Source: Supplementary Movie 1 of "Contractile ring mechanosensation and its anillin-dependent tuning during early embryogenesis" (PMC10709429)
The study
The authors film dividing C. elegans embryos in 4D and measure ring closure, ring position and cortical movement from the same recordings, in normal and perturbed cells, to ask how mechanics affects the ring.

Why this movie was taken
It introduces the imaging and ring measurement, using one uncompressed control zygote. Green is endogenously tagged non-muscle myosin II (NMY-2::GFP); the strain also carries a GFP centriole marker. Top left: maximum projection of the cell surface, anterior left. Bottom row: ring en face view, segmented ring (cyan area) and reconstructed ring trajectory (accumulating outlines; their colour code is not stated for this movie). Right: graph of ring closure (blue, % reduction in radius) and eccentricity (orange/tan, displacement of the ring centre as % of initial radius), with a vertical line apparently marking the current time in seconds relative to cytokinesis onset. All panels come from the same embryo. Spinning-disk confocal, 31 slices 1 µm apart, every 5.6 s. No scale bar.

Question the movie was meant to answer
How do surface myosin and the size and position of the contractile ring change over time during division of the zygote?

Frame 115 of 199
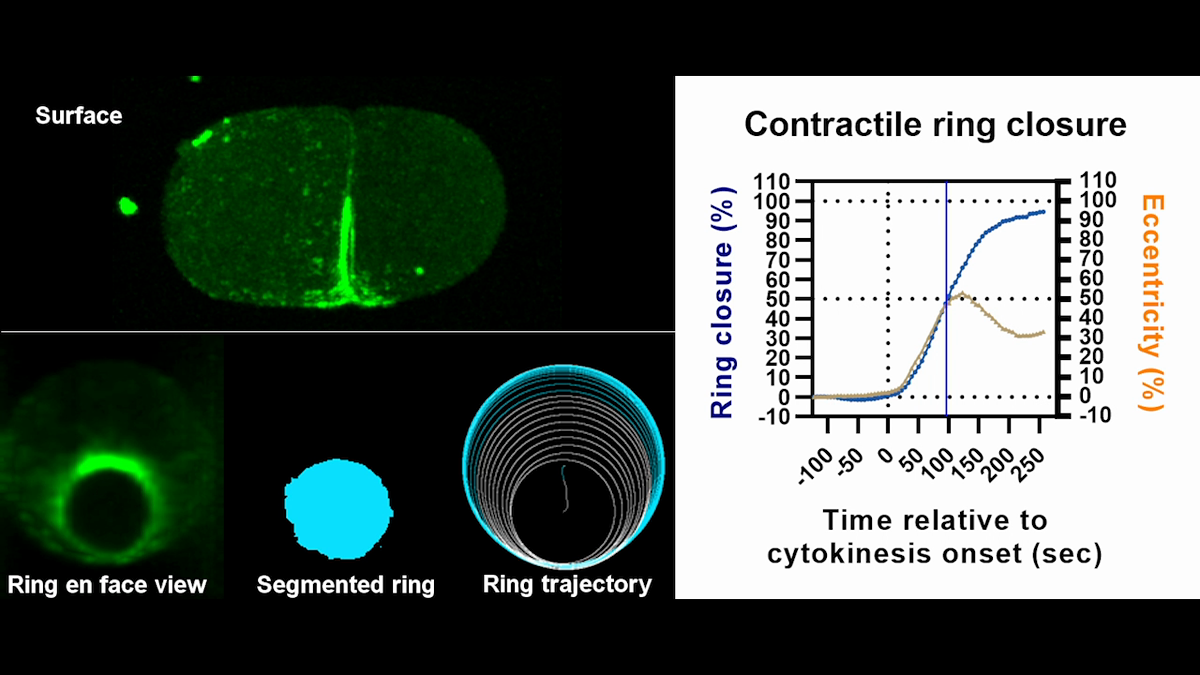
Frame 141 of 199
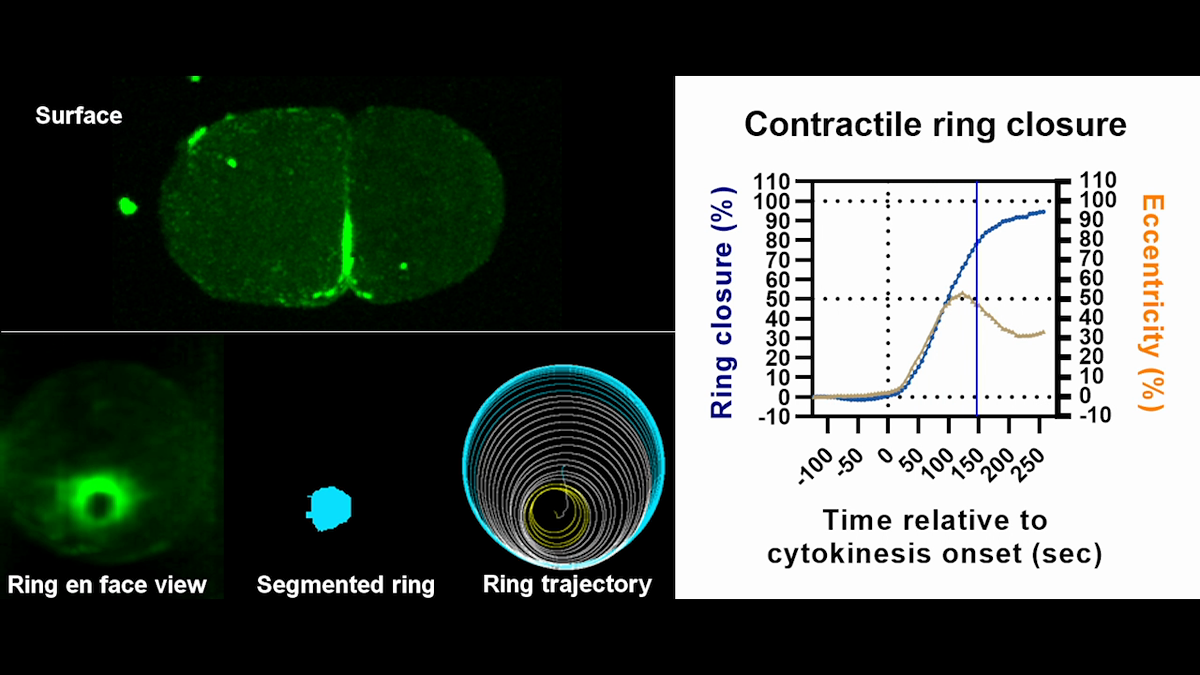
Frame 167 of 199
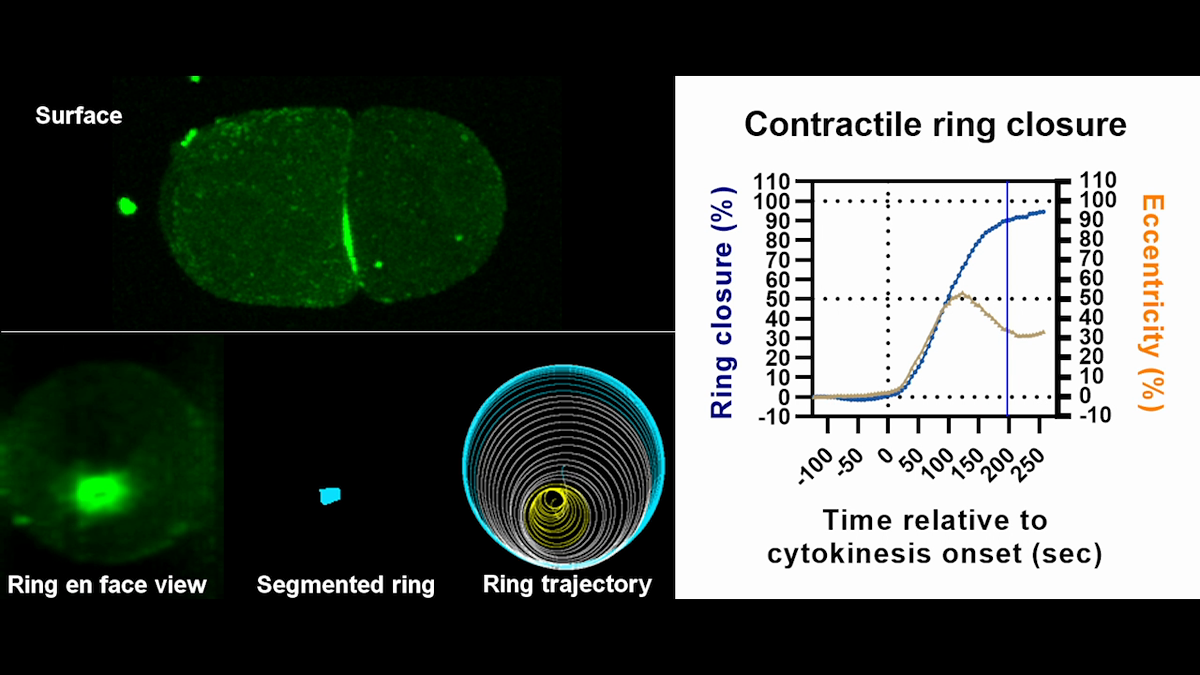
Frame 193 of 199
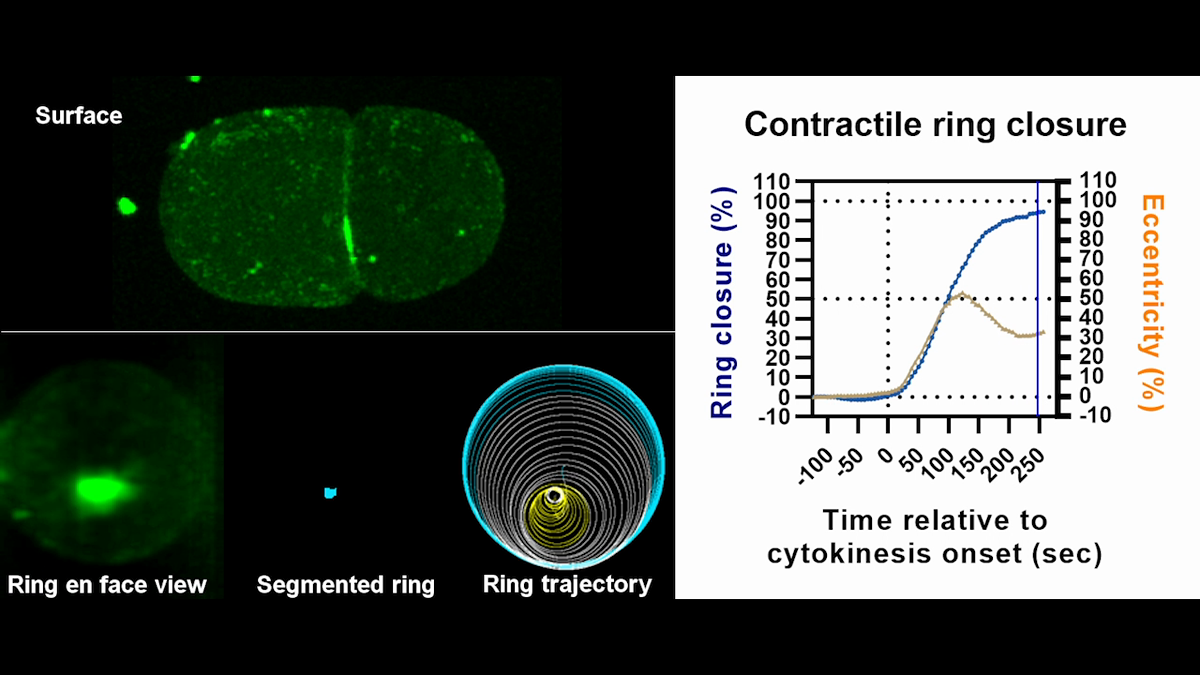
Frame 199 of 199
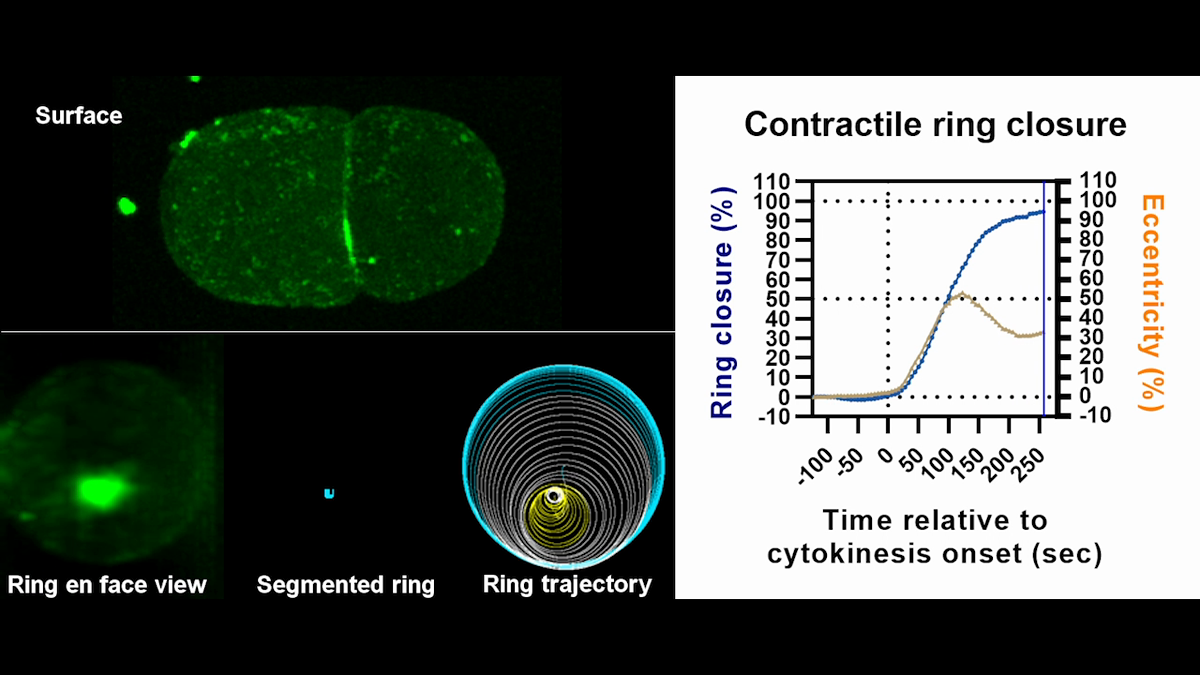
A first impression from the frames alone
The ring's edges swap roles: the leader stops dead while the laggard closes the rest. Frames: the upper edge of the segmented ring travels until about frame 136 and then stays within a pixel or two until about frame 182. The lower edge, almost fixed until about frame 119, moves in and does nearly all the remaining travel. Eccentricity peaks just above 50% and falls to the low thirties over the same period. So abrupt a halt looks more like a stop or anchor than gradual loss of force. Inference: the leading arc may dock on the spindle midzone, or the lagging arc may become able to pull only after it compacts. Lopsided furrowing is well known in this zygote, but so sharp an exchange is not explained by the background.

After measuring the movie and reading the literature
Ring edges trade speed during cell division
In the one control worm embryo filmed with both ring edges in view, the side that moves first slows over about 40 seconds and then stays put while the late side takes over; the source paper already plots this average exchange for 39 embryos.

The division ring of the C. elegans zygote closes from one side first. The reader saw the leading edge later stop while the lagging edge does the rest, and proposed that the leader hits a stop such as the spindle midzone. What could not be tested comes first: no movie shows a midzone, and only one control embryo shows both edges throughout, so cause is untested.

In that one embryo the exchange is real. The upper edge of the segmented ring reaches y=487 at frame 136 and stays at 487-488 to frame 182; the lower edge leaves y=558 only after about frame 116 and ends at 497. The printed curves agree, with eccentricity going from 53% to 31%. The raw en face view shows the same slowing until about 152 s, although its leading edge still creeps by about 3 px, and the cell outline does not drift. Later the hole is blurred beside saturated myosin, so the late stillness rests on the authors' segmentation.

The halt is not abrupt. Leading speed falls from 1.24 to 0.77, 0.42 and 0.05 px/s in successive windows, a decline of about 44 s. Lagging onset is simultaneous (115 against 118 s). The two speeds add to 1.25, 1.16 and 1.36 px/s before and through the handover, so closing is largely shared out anew. Against exact constancy, the mean-radius rate drops about 18% in the handover and further after 135 s.

The source paper already reports the exchange. Fig 1f plots both edges and Fig 4c their speeds for 39 embryos, crossing the same way, with ring-directed flow following each edge. Means cannot show how abrupt single embryos are. The text says that when one part is held back, others pull more cortex at a similar constriction rate. An earlier paper reports the same top-then-bottom switch in furrowing and flow, and a later one plots both edges again.

A midzone stop poorly explains the start of slowing, at about half closure and roughly twice the published contact radius. It is not excluded for the final standstill: that radius is about 3.5 um, and this ring reaches roughly 3.5-3.9 um at 135-140 s if the embryo is 50 um long, which is my assumption.

The other five movies give no independent repeat: one appears to be the same embryo, one is cropped, one ends early, one has no ring view, and one is a wandering mutant without a lasting halt.

Conclusion: a real but already plotted feature, overstated as a dead stop. Why the leading edge falls nearly to zero remains open.

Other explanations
(1) Leading arc docks on the spindle midzone. About 10% as cause of the handover; about 35% as a contributor to the final standstill. For: PMC6063732 says the ring meets the midzone at about 3.5 um radius and constriction changes. Assuming a 50 um embryo (no scale bar), this ring has R about 3.5-3.9 um at 135-140 s, when the leader stands still and total closure slows. Against: slowing starts near 100 s at about 50% closure (R about 7 um); the leader passes the cell centre; mean leading speed in Fig 4c stays slightly positive; peak eccentricity varies widely in controls (Fig 2a). Untested: no midzone marker. The single zen-4 embryo in Fig 4d also slows, but then regresses, so it is not a clean test.
(2) Lagging arc can pull only after it compacts: about 10%. The paper argues nearly the reverse, that compression inhibits flow there, but release from compression would look similar.
(3) General late slowing of the whole ring, added to a late lagging start: about 10%. The measured 18% drop in radius rate fits it; against, the lagging edge speeds up while the leader slows.
(4) Segmentation or saturation artefact: under 5% for the exchange; about 30% that it exaggerates the late stillness.
(5) Drift or rotation: under 3%; outline stable.

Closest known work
Nearest: PMC10709429 (source; opened). Same measures, mean exchange of edge speeds plotted for 39 embryos. Left over: the near-standstill and its 44 s time course in one embryo, a detail and not a new result.
PMC6063732 (eLife 2018; passages read): cortical flow is faster on top in the first half, when the furrow ingresses from the top, then faster on the bottom towards the end, when it ingresses from the bottom (map from 93 embryos). It also cites midzone contact at about 3.5 um radius (Carvalho 2009, not opened). Differs: flow, no per-edge halt.
PMC12013513 (JCB 2025; passages read): Fig 8C plots leading and lagging progression with the same equations in control and anillin-depleted zygotes; figure not viewed.
Searches returned nothing proposing that the leading arc alone docks; these were title-and-abstract searches.

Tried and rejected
Sharp hinge for the leading edge (worse fit than a soft one). Whole-embryo drift (outline stable). Segmentation-only effect (raw edges agree until about 152 s; raw tracking then fails because the hole is filled). Exactly constant closure (rejected: mean-radius rate falls about 18% in the handover). Image correlation to prove Movies 1 and 3 share an embryo (one matched-time pair scored no better than mismatches). Movie 4 tracking after frame 97 jumps to another edge and was discarded; Movie 6 thresholding was noisy.

